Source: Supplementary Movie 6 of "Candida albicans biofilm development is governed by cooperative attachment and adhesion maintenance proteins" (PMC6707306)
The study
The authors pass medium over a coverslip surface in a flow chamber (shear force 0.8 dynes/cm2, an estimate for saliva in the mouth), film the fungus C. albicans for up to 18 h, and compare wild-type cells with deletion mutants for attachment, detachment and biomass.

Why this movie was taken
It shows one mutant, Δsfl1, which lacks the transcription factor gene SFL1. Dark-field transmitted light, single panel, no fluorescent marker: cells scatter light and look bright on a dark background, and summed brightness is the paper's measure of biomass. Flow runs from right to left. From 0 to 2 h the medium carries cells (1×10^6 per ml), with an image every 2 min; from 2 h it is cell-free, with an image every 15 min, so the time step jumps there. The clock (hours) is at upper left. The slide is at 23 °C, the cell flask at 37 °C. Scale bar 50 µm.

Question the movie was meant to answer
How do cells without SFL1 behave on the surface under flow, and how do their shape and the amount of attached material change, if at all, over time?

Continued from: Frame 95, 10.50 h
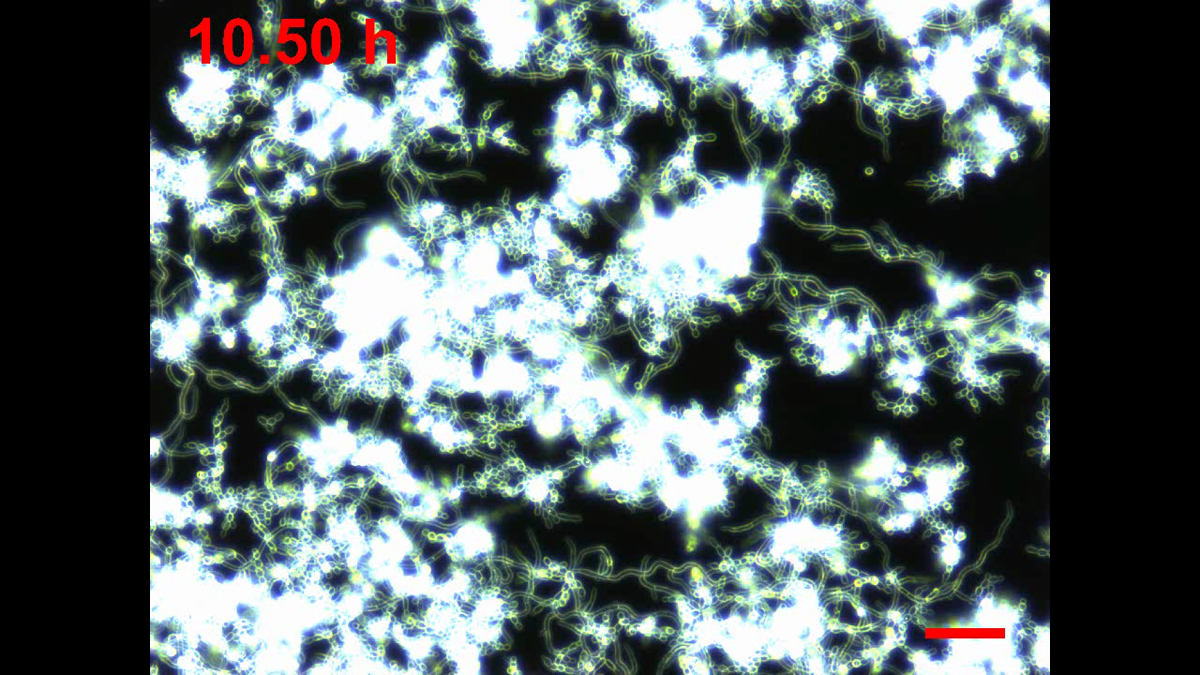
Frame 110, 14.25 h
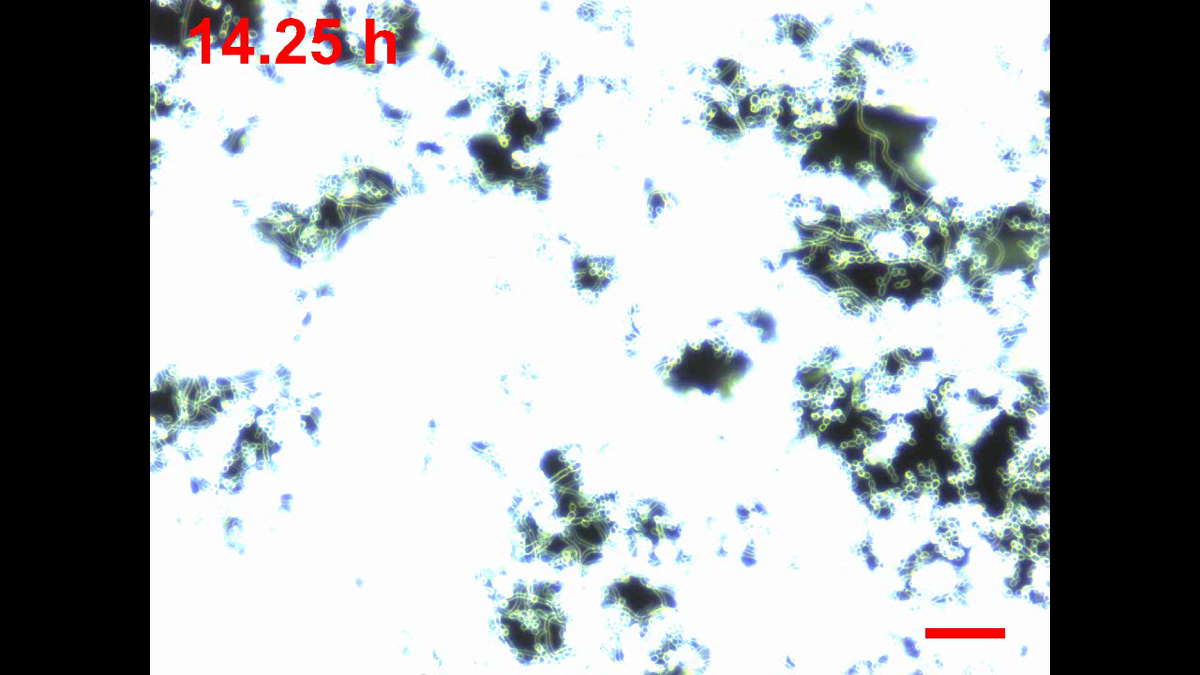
Retained growth brings the Δsfl1 biofilm close to confluence: bare glass falls from about a third of the field to less than a tenth. Open pockets in which single cells can still be resolved cover just under a fifth, mostly upstream. Budding probably still does most of the filling, since round and oval cells crowd the gap edges and settle along older filaments. Both forms persist; one exposed tube gains at least 30 µm before its end becomes hard to follow.

Anchorage fails locally even now. Between 12.50 and 13.00 h, the raised upstream clump that had trailed a blurred tail was lost or displaced downstream, exposing glass and resolvable cells. Drag probably overcame its few anchors, so its earlier persistence did not mean secure attachment. Isolated yeasts appear on bare glass by 11.00 h and become several pairs nearby; with cell-free medium, these were probably shed and recaptured, then budded.

The bright masses, now about seven-tenths of the field, are saturated, so summed brightness can level off even if the biofilm keeps thickening.

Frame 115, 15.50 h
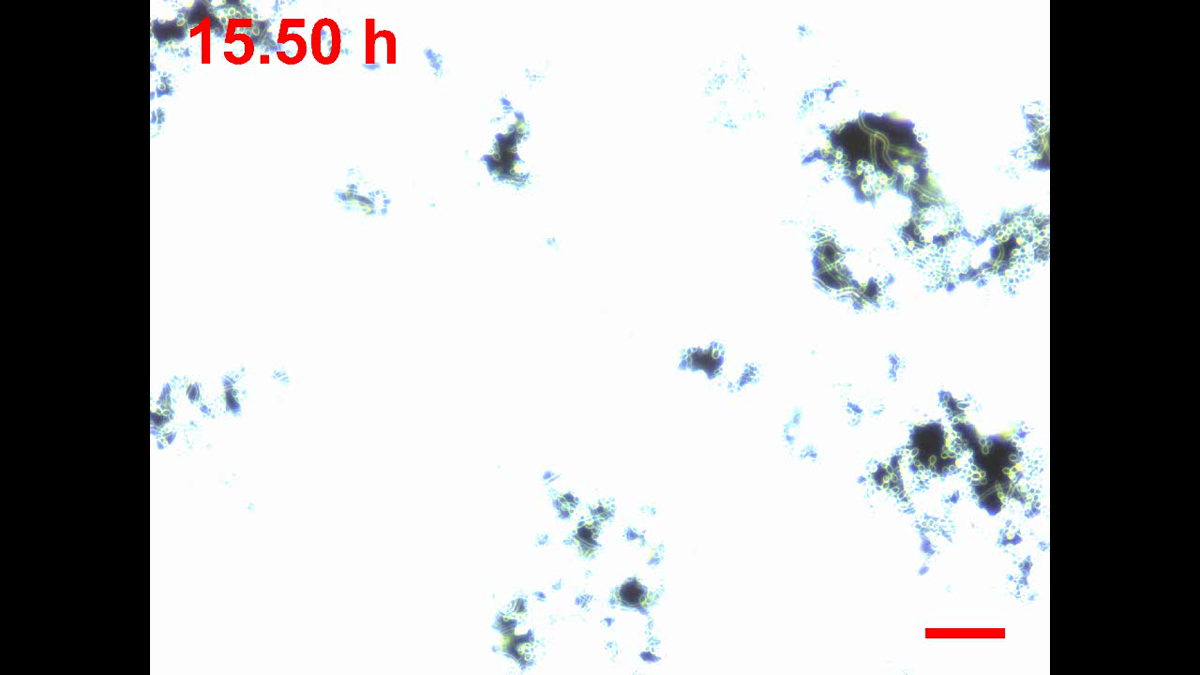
The attached Δsfl1 cells have almost closed the biofilm: open pockets in which cells can still be resolved shrink from just under a fifth of the field to about a seventeenth, mostly upstream, and truly bare glass within them to roughly a fiftieth. Budding probably leads, as round and oval daughters crowd the gap edges and gather beside the curved filament crossing the largest pocket, which stays put like a scaffold. Covering this last fraction takes little new growth, less than one doubling in 1.25 h, so most new cells probably add thickness that the saturated signal cannot show. Glare from thick masses may also exaggerate closure.

Part of the cover is not firmly attached. The small central gap is nearly covered by 15.25 h but reopens by 15.50 h, and a gap on the downstream side closes by 15.00 h, then partly reopens. Growth reverses too slowly to explain this, so overhanging or weakly held cells probably shift or peel away under drag. These losses remain local, with no large-scale detachment visible.

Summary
*Candida albicans* cells lacking Sfl1 build a biofilm in overlapping stages: capture, filamentation, budding and packing. Yeast-form cells catch on glass within minutes (0.03–0.07 h) and then on each other (0.13 h), occupying about 107 sites by 0.63 h. Wall adhesins probably hold them. Germ tubes are evident by 0.63 h and lengthen in place by 1.13 h, while other cells stay yeast-form or bud. After the medium becomes cell-free at 2 h, growth takes over. Tubes extend about 10–12 µm per hour and bridge neighbours by 3.00 h, and retained daughters turn sites into merging microcolonies by 6.75 h, with covered area doubling about every 1.6–2.2 h. By 8.75 h, colonies also thicken and traced tips reach about 20 µm per hour. Budding then probably does most of the filling around the filament scaffold, leaving less than a tenth of the glass bare at 14.25 h and about a fiftieth at 15.50 h. Raised clumps are lost or shift repeatedly, probably through drag on few anchors, but gain far exceeds visible loss. From about 17.25 h the whole field is saturated, so the rest of the film, to 23.50 h, reports neither growth nor detachment.

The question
The movie answers this clearly for behaviour, partly for amount. Cells without Sfl1 attach, mostly hold on and accumulate biomass at this shear, from about fourteen cells or groups (0.03 h) to near-confluence (15.50 h). Their shape changes from round or oval yeast (0.03 h) to a mixture of yeast and filaments (0.63 and 3.00 h), and both persist in dense colonies (8.75 h). Amount is clear only while cells are resolvable: saturated cores hide thickness, so brightness late on is a lower limit. This movie alone shows no wild type, but the paper's wild-type movie gives a contrast. Wild-type cells cover a similar area at 2 h (about 5% against 4–5%), stay as budded or elongated chains without long tubes, thin to about 2–3% by 7.25 h while Δsfl1 reaches about 29%, and recover to only about 20% by 17.75 h. Losing Sfl1 therefore probably promotes filamentation and keeps cells on the surface, as expected of a repressor of filamentation and of adhesin genes such as *ALS3* and *HWP1* (PMC11774045). This rests on one field per strain.

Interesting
1. Early tubes mostly point upstream (0.63 h), although blurred loose ends later trail downstream. Buds on the first settlers also point upstream (0.13 h), and wild-type pairs share the bias, so this is not special to tubes or to Sfl1 loss. The younger, thinner end may anchor first and let the mother swing downstream. The alignment is clear; the cause is a guess. Reversing the flow, filming landings at high speed and testing adhesin mutants (*als3*, *hwp1*) would test it.

2. Founders on the same glass choose differently: some filament, some only bud, and one colony can do both (3.00–8.75 h). This could reflect cell age, cell-cycle stage or priming at 37 °C before landing. I am confident of the mixture, not its cause. Lineage tracking with an *HWP1* promoter reporter, plus a flask held at 23 °C, would separate these, with wild type alongside.

3. Tip extension rises gradually from about 12 µm per hour (3–5 h) through 17 to about 20 µm per hour by 8.75 h, then measures 17–18 in one tip. Longer filaments may supply more vesicles to each tip. My confidence is moderate, because few tips could be traced. Tracking many tips with a labelled secretory vesicle marker, at constant temperature, would test it.

